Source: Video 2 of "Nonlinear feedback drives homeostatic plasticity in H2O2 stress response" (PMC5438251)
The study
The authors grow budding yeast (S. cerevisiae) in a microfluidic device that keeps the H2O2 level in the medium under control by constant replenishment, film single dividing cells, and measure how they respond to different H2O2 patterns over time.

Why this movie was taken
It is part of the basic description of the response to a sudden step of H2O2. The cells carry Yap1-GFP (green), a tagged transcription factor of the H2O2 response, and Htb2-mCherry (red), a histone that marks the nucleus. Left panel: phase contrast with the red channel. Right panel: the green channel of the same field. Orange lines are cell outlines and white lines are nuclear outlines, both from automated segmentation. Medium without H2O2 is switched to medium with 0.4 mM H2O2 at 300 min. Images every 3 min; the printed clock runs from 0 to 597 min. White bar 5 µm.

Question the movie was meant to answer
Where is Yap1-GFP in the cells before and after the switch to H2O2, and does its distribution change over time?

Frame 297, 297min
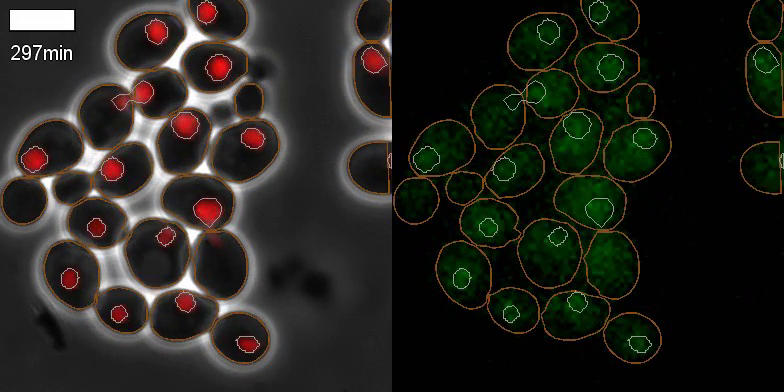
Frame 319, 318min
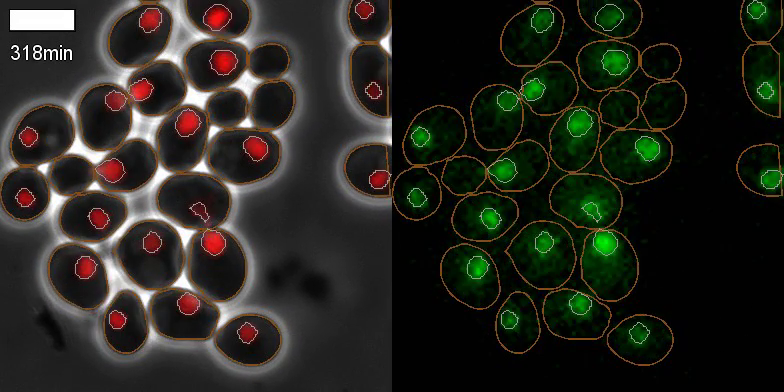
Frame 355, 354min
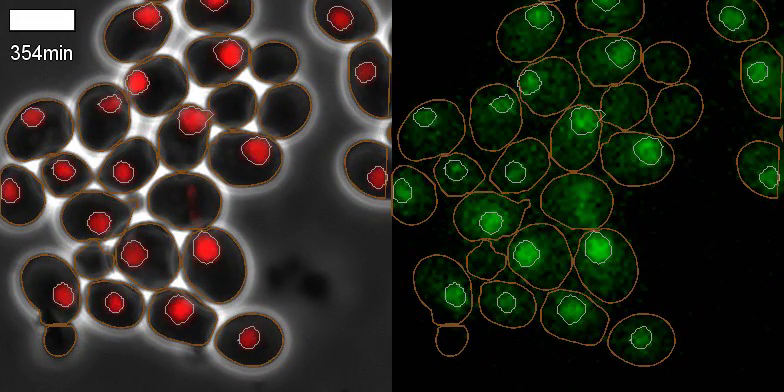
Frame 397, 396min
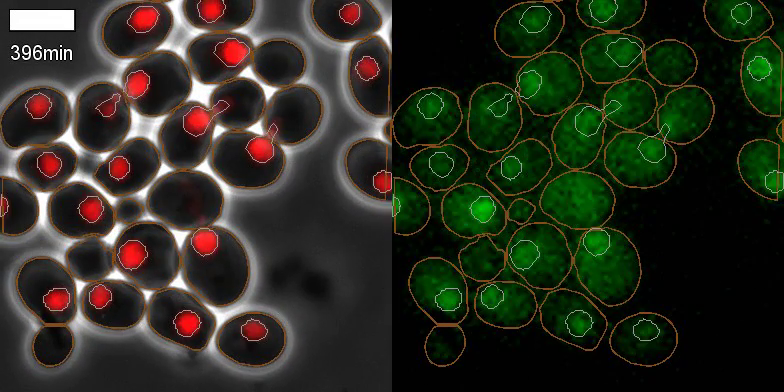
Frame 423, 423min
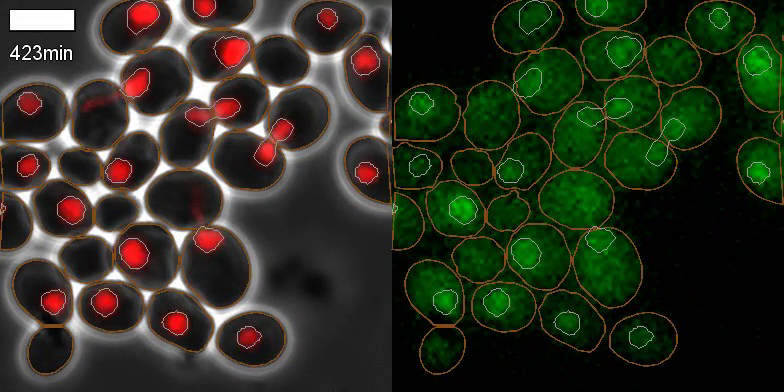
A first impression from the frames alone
Length of the mitotic hold may depend on cycle position when peroxide arrives, with cells that bud just before or during the alarm held longest. Seen: buds that emerge at about 297-339 min belong to mothers that separate chromatin very late (about 447, 453 and 543 min) or not by the last usable view (lower-central, left-central, apparently bottom-left). A left-side pair already in anaphase at 321-324 min finishes, and one of its cells later buds and divides by 435 min. Known: bud emergence roughly coincides with S phase, and oxidative damage can stall replication forks. Inference: exposure during S phase may cause damage that holds cells before anaphase long after Yap1 has left the nuclei. This would explain the unequal recovery in one isogenic colony. The upper-left and original right-central pairs stalled before the switch and need another cause.

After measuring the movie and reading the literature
Budded yeast wait hours to divide after peroxide
In one small colony, all six trackable yeast cells that had a young bud, or were just making one, when peroxide arrived waited hours before separating their chromosomes, but whether their exact stage set the length of the wait, and why, was not tested.

A yeast cell makes its bud at about the time it begins copying its DNA, and normally moves chromatin into that bud within the hour. In this colony, before peroxide reached the cells, 16 of 17 buds received chromatin 21-48 min after tracking began; one took 78 min.

The decisive tests are missing: no S-phase marker, no clearly G2 cell at arrival, no peroxide-free run, no mutant. What can be seen is this. Six of six trackable cells with a young or emerging bud at arrival held undivided chromatin for 84 to more than 260 min. Three with buds visible at about 282-291 min separated at about 447, 456 and 543. Three with buds from about 315-327 min had not cleanly separated by 594, and two never moved chromatin into the bud. Of ten later buds scored in the same peroxide, eight took 18-30 min and two about an hour. Those ten are mostly from recovered families, and several edge buds that could not be scored may include late holds.

Two corrections matter. Yap1 entered the nucleus in ten of ten scored cells at the 318 min frame, so peroxide arrived about 15 min after the printed switch. One 'escaper' had then already divided and the other was segregating. The earlier buds were 24-33 min old, perhaps past replication. 'Any cell before anaphase is stopped' therefore fits as well as 'replicating cells are stopped'. Second, unbudded cells also lost hours; one had no bud by the end, so budded cells are not the slowest by total delay.

The claim that later buds are held longer rests on six cells, three unfinished. Clock-time order gives p=0.008, but the interval itself gives p=0.07, with two neighbouring pairs in reverse order. Bud size is a poor explanation, since two buds grew to about 3600 pixels without receiving chromatin. Two pairs were already slow or stalled before peroxide arrived.

The paper attributes prolonged budded arrest to DNA damage from other strains at the same dose. Its lineage plot and Video 4 are mixed on timing: of three mothers budding just before the switch, two arrest and one adapts; three budding after it stop growing altogether. Video 1 has no nuclear marker and holds a possible counter-example. Fig 1-supp 2, with single-cell budding at this dose, was not opened before the calls ran out.

Verdict: the long holds are real in six cells. A damage checkpoint is the likely cause but was not tested here. S-phase specificity and grading are unproven. Older work, recalled but unread, probably covers the kind of effect.

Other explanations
1. Any pre-anaphase cell arrests, with no special S-phase sensitivity; ~0.4. For: 3 of 6 held buds were 24-33 min old; the single informative escaper was already segregating. Against: the 3 buds emerging at arrival had not separated by 594, but this is only a trend.
2. Metabolic growth arrest or bud-size control; ~0.1. For: summed area growth of 15 tracked cells fell to ~40% between 348 and 390 min; late buds start small. Against: chromatin entered held buds of 1561-2144 px (baseline median 1388, ordinary range 1043-1724, so partly overlapping), and buds 38 and 44 reached ~3600 px with none.
3. Chance, shared lineage or damage present before peroxide; ~0.1 with artefacts. For: 2/17 and 4/20 stalled before arrival; one colony from two starting cells, one bearing a bud. Against: 16 of 17 baseline intervals are short.
4. Artefact: outline errors (bud 44 tracked only from 393), debris at bud 38, some saturation. These shift single times but do not create hours of undivided chromatin.

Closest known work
Nearest opened: PMC5438251 (source; figures and passages). Same arrest, with damage markers and budding times. What would be left as new is only sorting the pre-anaphase hold by bud age at arrival, here n=6 and unproven.
PMC9678356 (opened by passages): single yeast cells under salt, cycle phase scored from bud and nucleus; no connection found between phase and growth recovery. Different stress and read-out.
Not opened, openings seen only: PMC4100011 (NEIL1-knockdown mouse cells hypersensitive to H2O2 in S phase); PMC4572706 and PMC11630823 (pre-anaphase damage arrest in yeast).
From memory, unverified leads: Leroy, Mann and Marsolier, EMBO J 2001 (cell-cycle-specific Rad53 signalling of oxidative lesions, S phase sensitive); Flattery-O'Brien and Dawes 1998 (RAD9-dependent G2 arrest by H2O2). The id tried for the first was not in the open collection and searches did not find it (21, 35). If recalled correctly they largely anticipate both main explanations.

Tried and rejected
First outline segmentation failed and was replaced (6, 7). Frame repeats: each image is shown three times, true sampling 3 min. Nuclear saturation 0-6%. Bud size tested and disfavoured, with overlapping ranges (33). Printed 300 min as arrival time rejected (33, 37). Rising histone signal was not read as extra DNA, since unbudded cells rise too and display and focus are uncontrolled (33). Video 1 could not give anaphase times. Ten paper searches did not find the recalled 2001 paper. The earlier draft wrongly called two Video 4 mothers founders, and counted bud 30, which divided after arrival, in the baseline; both are corrected.

